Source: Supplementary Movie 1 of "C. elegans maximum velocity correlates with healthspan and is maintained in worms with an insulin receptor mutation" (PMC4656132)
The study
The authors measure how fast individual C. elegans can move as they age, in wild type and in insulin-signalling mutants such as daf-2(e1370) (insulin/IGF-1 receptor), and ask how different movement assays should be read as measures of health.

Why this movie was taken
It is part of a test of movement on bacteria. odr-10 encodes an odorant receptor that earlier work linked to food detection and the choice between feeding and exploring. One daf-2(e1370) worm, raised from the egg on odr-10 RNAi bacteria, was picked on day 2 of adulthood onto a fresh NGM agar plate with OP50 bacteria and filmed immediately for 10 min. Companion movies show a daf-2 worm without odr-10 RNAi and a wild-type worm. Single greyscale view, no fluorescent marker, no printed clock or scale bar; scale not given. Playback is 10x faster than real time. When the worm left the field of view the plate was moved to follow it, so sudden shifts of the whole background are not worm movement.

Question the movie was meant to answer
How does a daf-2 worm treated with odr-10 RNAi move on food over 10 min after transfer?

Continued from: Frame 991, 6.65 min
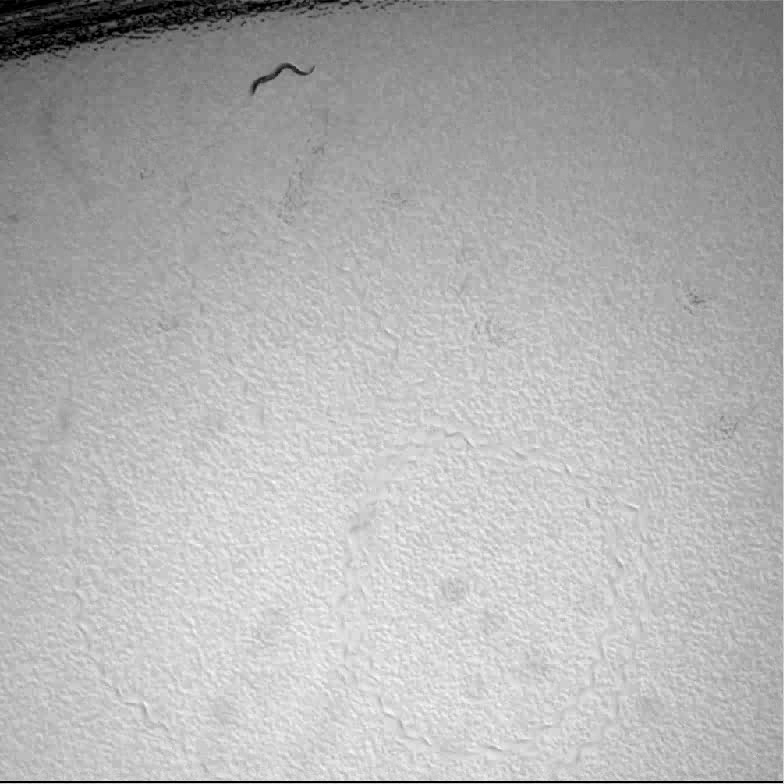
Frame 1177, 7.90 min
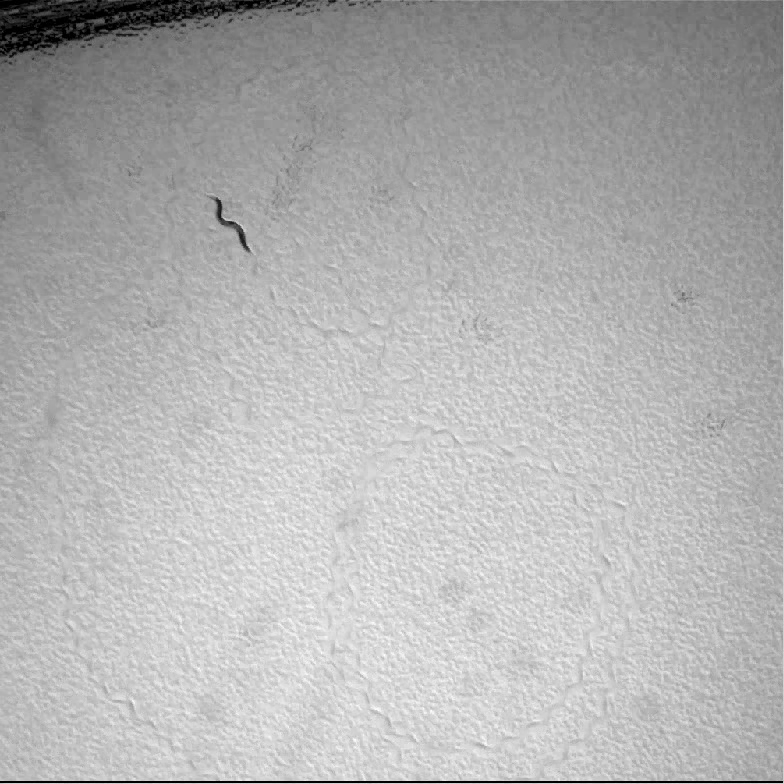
The daf-2 worm is still in forward travel nearly eight minutes after transfer, but two short hesitations now break the run. It covers about seven body lengths, averaging five and a half per minute. Near 6.92 min it almost stops for about two seconds while the head curls into a deep hook, then sets off on a heading some 50 degrees round. At 7.50 to 7.53 min it nearly halts again, with at most a few hundredths of a body length of backward slip, and stays slow until about 7.7 min before recovering to about six and a half.

The heading swings about 260 degrees in the usual direction, first away from the dark boundary and then back toward it. The edge or thinner food could have started this turn, but the curving continues well into the lawn, which favours a persistent dorsal or ventral bias in head and neck bending. The second hesitation comes with a deep head bend near what looks like an older groove, as at 3.41 min, but the first has no clear groove nearby, so contact with a groove is not needed.

Such hesitations could be moments when the drive to roam weakens, but none becomes dwelling. The recovery without a visible plate shift again fits sustained roaming, though the looping keeps the worm in one area.

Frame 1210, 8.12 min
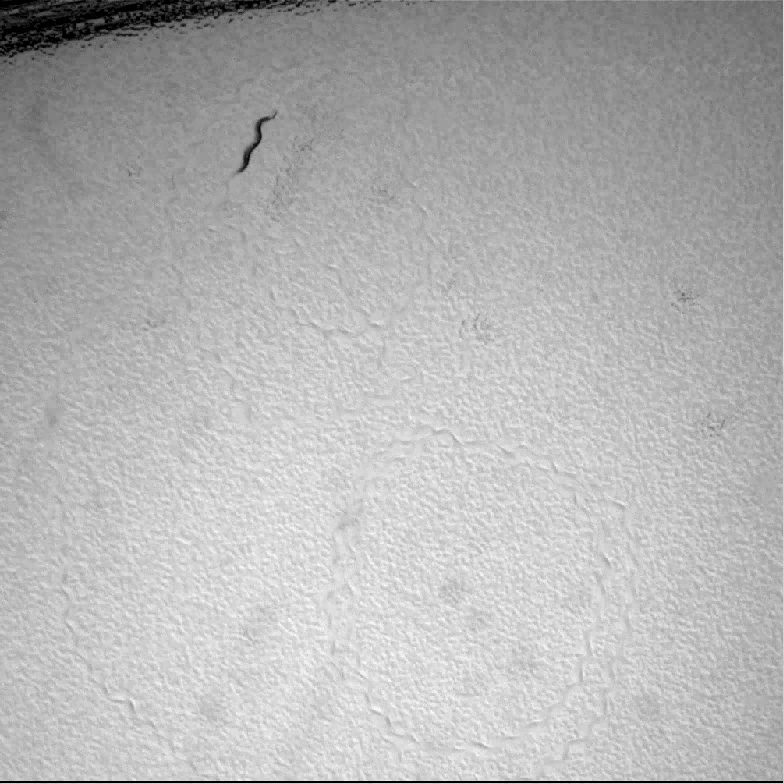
The daf-2 worm makes a sharp turn without interrupting its forward run. Within about two seconds its head swings into a deep hook, folding the front half into an open C. The rest of the body then follows around that bend, which stays almost fixed on the agar until the tail passes. The head never approaches the tail and no backing is seen, so this is exaggerated steering rather than a reversal with an omega turn.

The heading changes by about 60 to 65 degrees, in the same direction as the preceding curve, then nearly straightens after 8.05 min. Head and neck motor neurons probably drove one much stronger half-cycle on the favoured side, which the body circuit passed back. No clear older groove lies at the hook, so groove contact is not needed to trigger one.

The worm still covers just over one body length, about five per minute, slowing only while the hook forms near 7.95 min. Dwelling has not begun, still consistent with odr-10 knockdown.

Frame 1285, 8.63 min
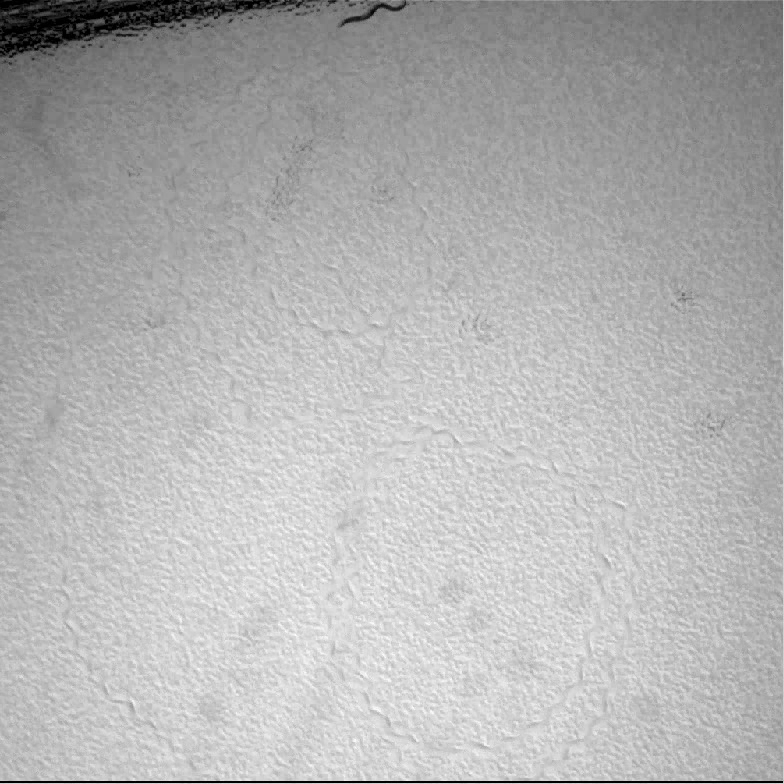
The daf-2 worm makes a brief reversal, the first visible one, then resumes forward travel. Its progress fades from about 8.18 min, and near 8.24 min the whole body slides back about a tenth of a body length, tail first. About a second later it is moving forward again. In other work, backing is driven by A-type motor neurons under command interneurons such as AVA, so that circuit probably took over for a moment. No omega turn or lasting change of heading follows.

Over the whole interval the worm covers only a little over two body lengths, about four per minute. It recovers to about five, slows again near 8.47 min without backing, and then picks up. The heading swings some 45 to 50 degrees in the usual direction until the worm runs nearly parallel to the dark boundary; the usual bias in head and neck bending, or sensing of altered food or surface near the edge, could produce this.

The plate stays still, so no jolt explains the reversal or the slowing. Reversals and slow travel are features of dwelling, so the roaming state may be weakening here, but fatigue, waning arousal or the edge could also contribute, and the quick recovery means dwelling has not set in.

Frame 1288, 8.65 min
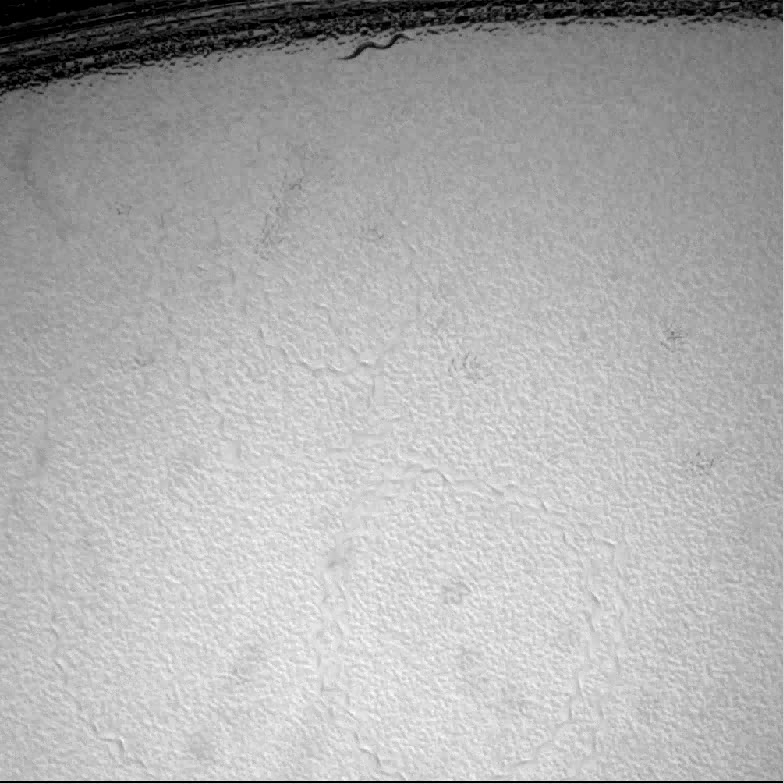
The daf-2 worm keeps moving forward through another shift of the plate, now alongside the dark boundary. Measured against marks in the lawn, its thin, tapered tail advances about a sixth of a body length in roughly a second, and the body keeps its shallow waves. It does not reverse or visibly flinch, as at 4.09 and 6.65 min, so the jolt again seems to have little effect. The interval is too short to tell whether the recent slowing continues.

With more of the boundary in view, its curved, layered band looks like the agar rim or dish wall, and the worm lies within a small fraction of its length from it, heading nearly parallel. A sloping or drier surface, or thinner food, there could therefore affect its steering and speed. This makes an edge effect a more plausible cause of the slowing, without excluding fatigue or waning arousal, and says nothing new about odr-10 knockdown.

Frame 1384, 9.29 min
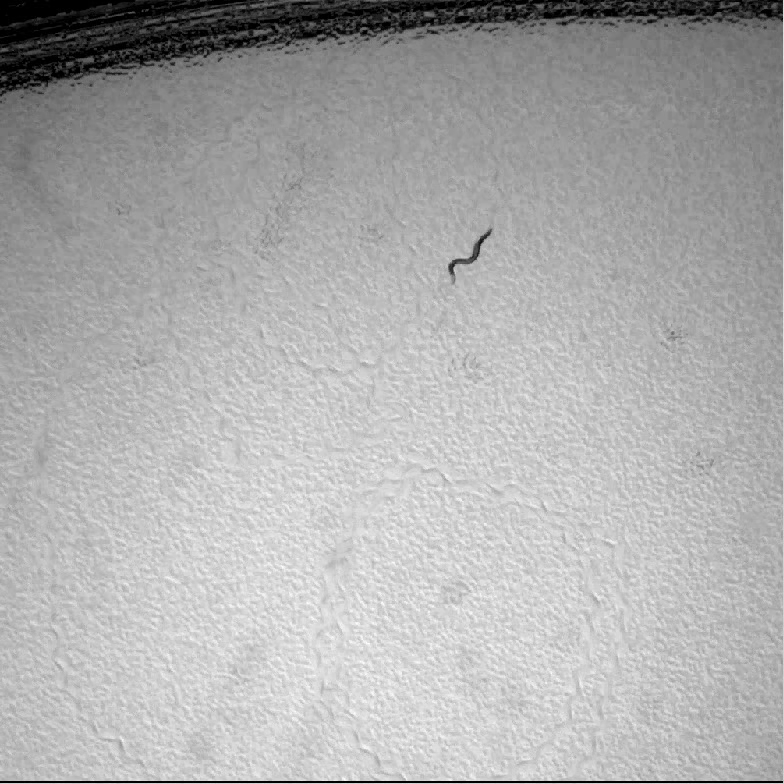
The daf-2 worm steers away from the rim and back into the lawn without interrupting its forward run. The turn starts beside the dark boundary: by 8.76 min the front half bends sharply inward while the tail still lies along the rim, and the body then follows it round. No backing or omega turn is visible. The heading keeps rotating the same way, about 130 degrees in all, well after the worm leaves the boundary. The rim may have triggered the first sharp bend, but the continued curve again points to biased head and neck bending, and it carries the worm back toward food it has already crossed.

It covers about three and a half body lengths at five to six per minute, easing to about four and a half at the end. Pace had already recovered beside the rim and dips again away from it, which weakens my edge explanation for the slowing. The run is clearly slower than the seven or so per minute of the first minutes, perhaps from fatigue, waning arousal or partial settling on the food, but it is still not dwelling after nine minutes, which remains consistent with odr-10 knockdown.

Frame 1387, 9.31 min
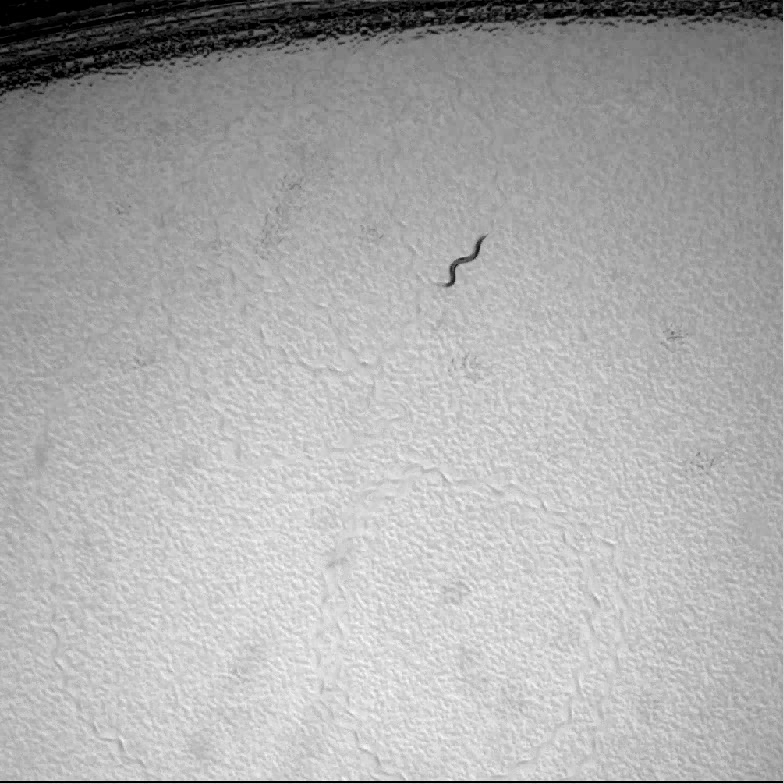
The daf-2 worm continues its forward crawl through the lawn, advancing its tail by about a tenth of a body length in roughly a second. Its head, which was bent to one side, now swings across to the other, leaving a new bend just behind it at about the spot the head tip had reached. The neck and midbody bends stay nearly fixed on the agar while the body slides through them. After more than nine minutes, low-slip wave propagation therefore still works, so the slower pace noted recently is not accompanied by any visible loss of coordination or grip. If the slowing is real, it probably reflects less frequent bending, whether from muscle fatigue or weaker drive to the motor circuit, rather than wasted movement.

The head again reaches both sides, as expected for normal alternating dorsal and ventral contraction, but one half-swing cannot show whether the turning bias persists. The interval is too short for a reliable speed and adds nothing on odr-10 knockdown.

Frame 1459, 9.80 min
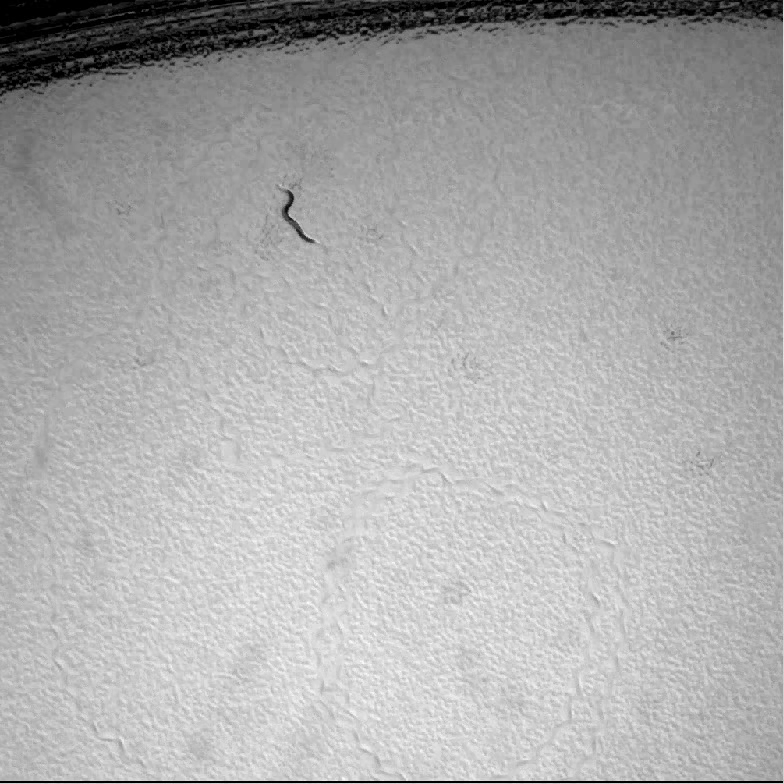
The daf-2 worm turns sharply back toward the rim but stays in its forward run almost ten minutes after transfer. It covers just over two and a half body lengths at five to six per minute, dipping to a little over four between 9.48 and 9.56 min as the body rounds a deep bend, then recovering to about six. The head leads throughout, no backing is visible and dwelling has not begun.

The heading rotates about 110 degrees, most of it at that bend and in the same direction as the turn off the rim. The bend forms just behind the head and stays fixed on the agar while the tail passes, leaving a kink in the groove. Head and neck motor neurons probably deepened one half-cycle on the favoured side, as at 8.12 min.

The pace returns after the bend but not to that of the first minutes, so some fatigue, waning arousal or partial settling remains possible. Sustained movement on food fits odr-10 knockdown releasing roaming, but establishing that requires the untreated daf-2 comparison.

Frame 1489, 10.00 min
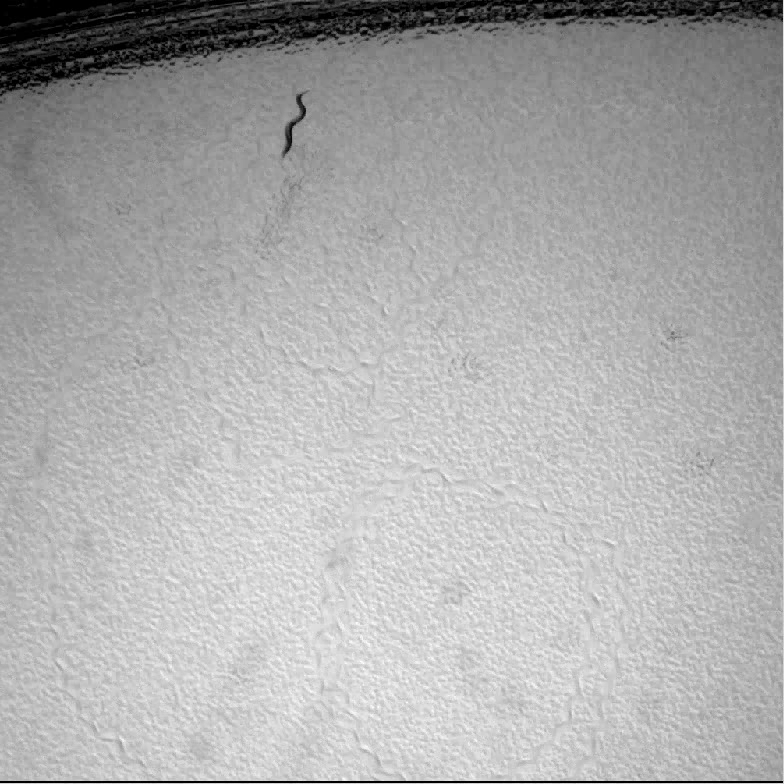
The daf-2 worm ends the ten minutes still running forward. It covers just over one body length in twelve seconds, five to six per minute, with head and tail advancing together and no halt as it crosses a disturbed patch of lawn. Bends still pass tailward with little slip, and the heading swings about 40 to 50 degrees, in the same direction as the last turn, toward the rim.

Across the movie the worm covers roughly 60 body lengths, about six per minute, without sustained dwelling. It averages nearly seven per minute in the first five minutes and a little over five in the last five, so it slows by about a fifth, perhaps from fatigue, waning arousal or partial settling, but does not stop. The muscles and motor circuit of this daf-2 animal can therefore sustain crawling on food. The untreated daf-2 companion starts just as fast but stops travelling by about 1.3 min and stays within one body length afterwards. The contrast fits reduced ODR-10 food sensing releasing roaming, but one animal of each kind cannot show that odr-10 knockdown is the cause.

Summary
This daf-2(e1370) adult treated with odr-10 RNAi crawled forward on OP50 for essentially the whole ten minutes. Head bends pass tailward as alternating dorsal and ventral muscle contractions, and because each bend stays almost fixed on the agar (1.05–1.11, 1.98 and 9.31 min), nearly all of each wave becomes travel. After a held opening picture, the worm left at about eight body lengths per minute, hesitated for a few seconds near 0.75 min, then drove one wide lap and much of a second by about 3 min. It made a deep head hook at 3.41 min, followed a wider arc onto new food, and looped tightly again from about 5 min, with a U-shaped forward turn at 5.6 min and an open-C turn just before 8.0 min. It paused near 6.92 and 7.5 min, backed once by about a tenth of a body length at 8.24 min, skirted the rim around 8.6 min and turned off it. Its pace fell by about a fifth, from nearly seven body lengths per minute in the first half to a little over five in the second. Reduced food sensing may have released roaming; motor capacity was clearly sufficient.

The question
The worm moved persistently and fairly fast on food, covering roughly 60 body lengths at about six per minute, with no sustained dwelling and one brief reversal. The movie answers clearly how this animal moved. The untreated daf-2 companion began at a similar speed but stopped travelling by about 1.3 min, just past a faint line in its lawn, and then stayed within one body length. The wild-type companion kept moving throughout, at roughly seven to eight of its own body lengths per minute. The treated worm therefore resembled wild type more than untreated daf-2. In other work, daf-2 mutants roam less on food but crawl normally when they do (PMC2762077), so a change in behavioural state, not muscle strength, is the likelier explanation. One worm per condition, without replicates or a measure of knockdown, still cannot establish odr-10 as the cause. Arousal from picking alone is less likely, since the untreated worm was also picked and soon settled.

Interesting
The worm turned one way almost throughout, about five full turns in all. The bias weakened between about 3.4 and 4.7 min but showed no sustained switch of side. This could mean a dorsal or ventral imbalance in head bending whose strength other circuits adjust. The wild-type companion also circled mainly one way, so odr-10 knockdown is not needed for it. I am confident of the looping, not its cause. Tracking many worms with the vulval side scored, on and off food, would test it.

Single deep head hooks reoriented the worm by about 50 to 100 degrees without the usual reversal first (5.6, 6.93, about 8.0 and 9.5 min), while its one visible reversal (8.24 min) led to no turn. Steering therefore seems to work without the reversal–omega sequence; I am fairly confident. High-rate filming with calcium imaging of head motor neurons such as SMD and RIV would test it.

Plate shifts (0.54–0.57, 4.05–4.09, 6.55–6.65 and 8.63–8.65 min) provoked no visible reversal, although a short pause followed the first by some eight seconds. Roaming, daf-2 or odr-10 RNAi might dampen mechanosensory responses, or the jolts were simply weak; I am unsure. Calibrated taps given to wild-type and daf-2 worms, with and without odr-10 RNAi, would separate these.

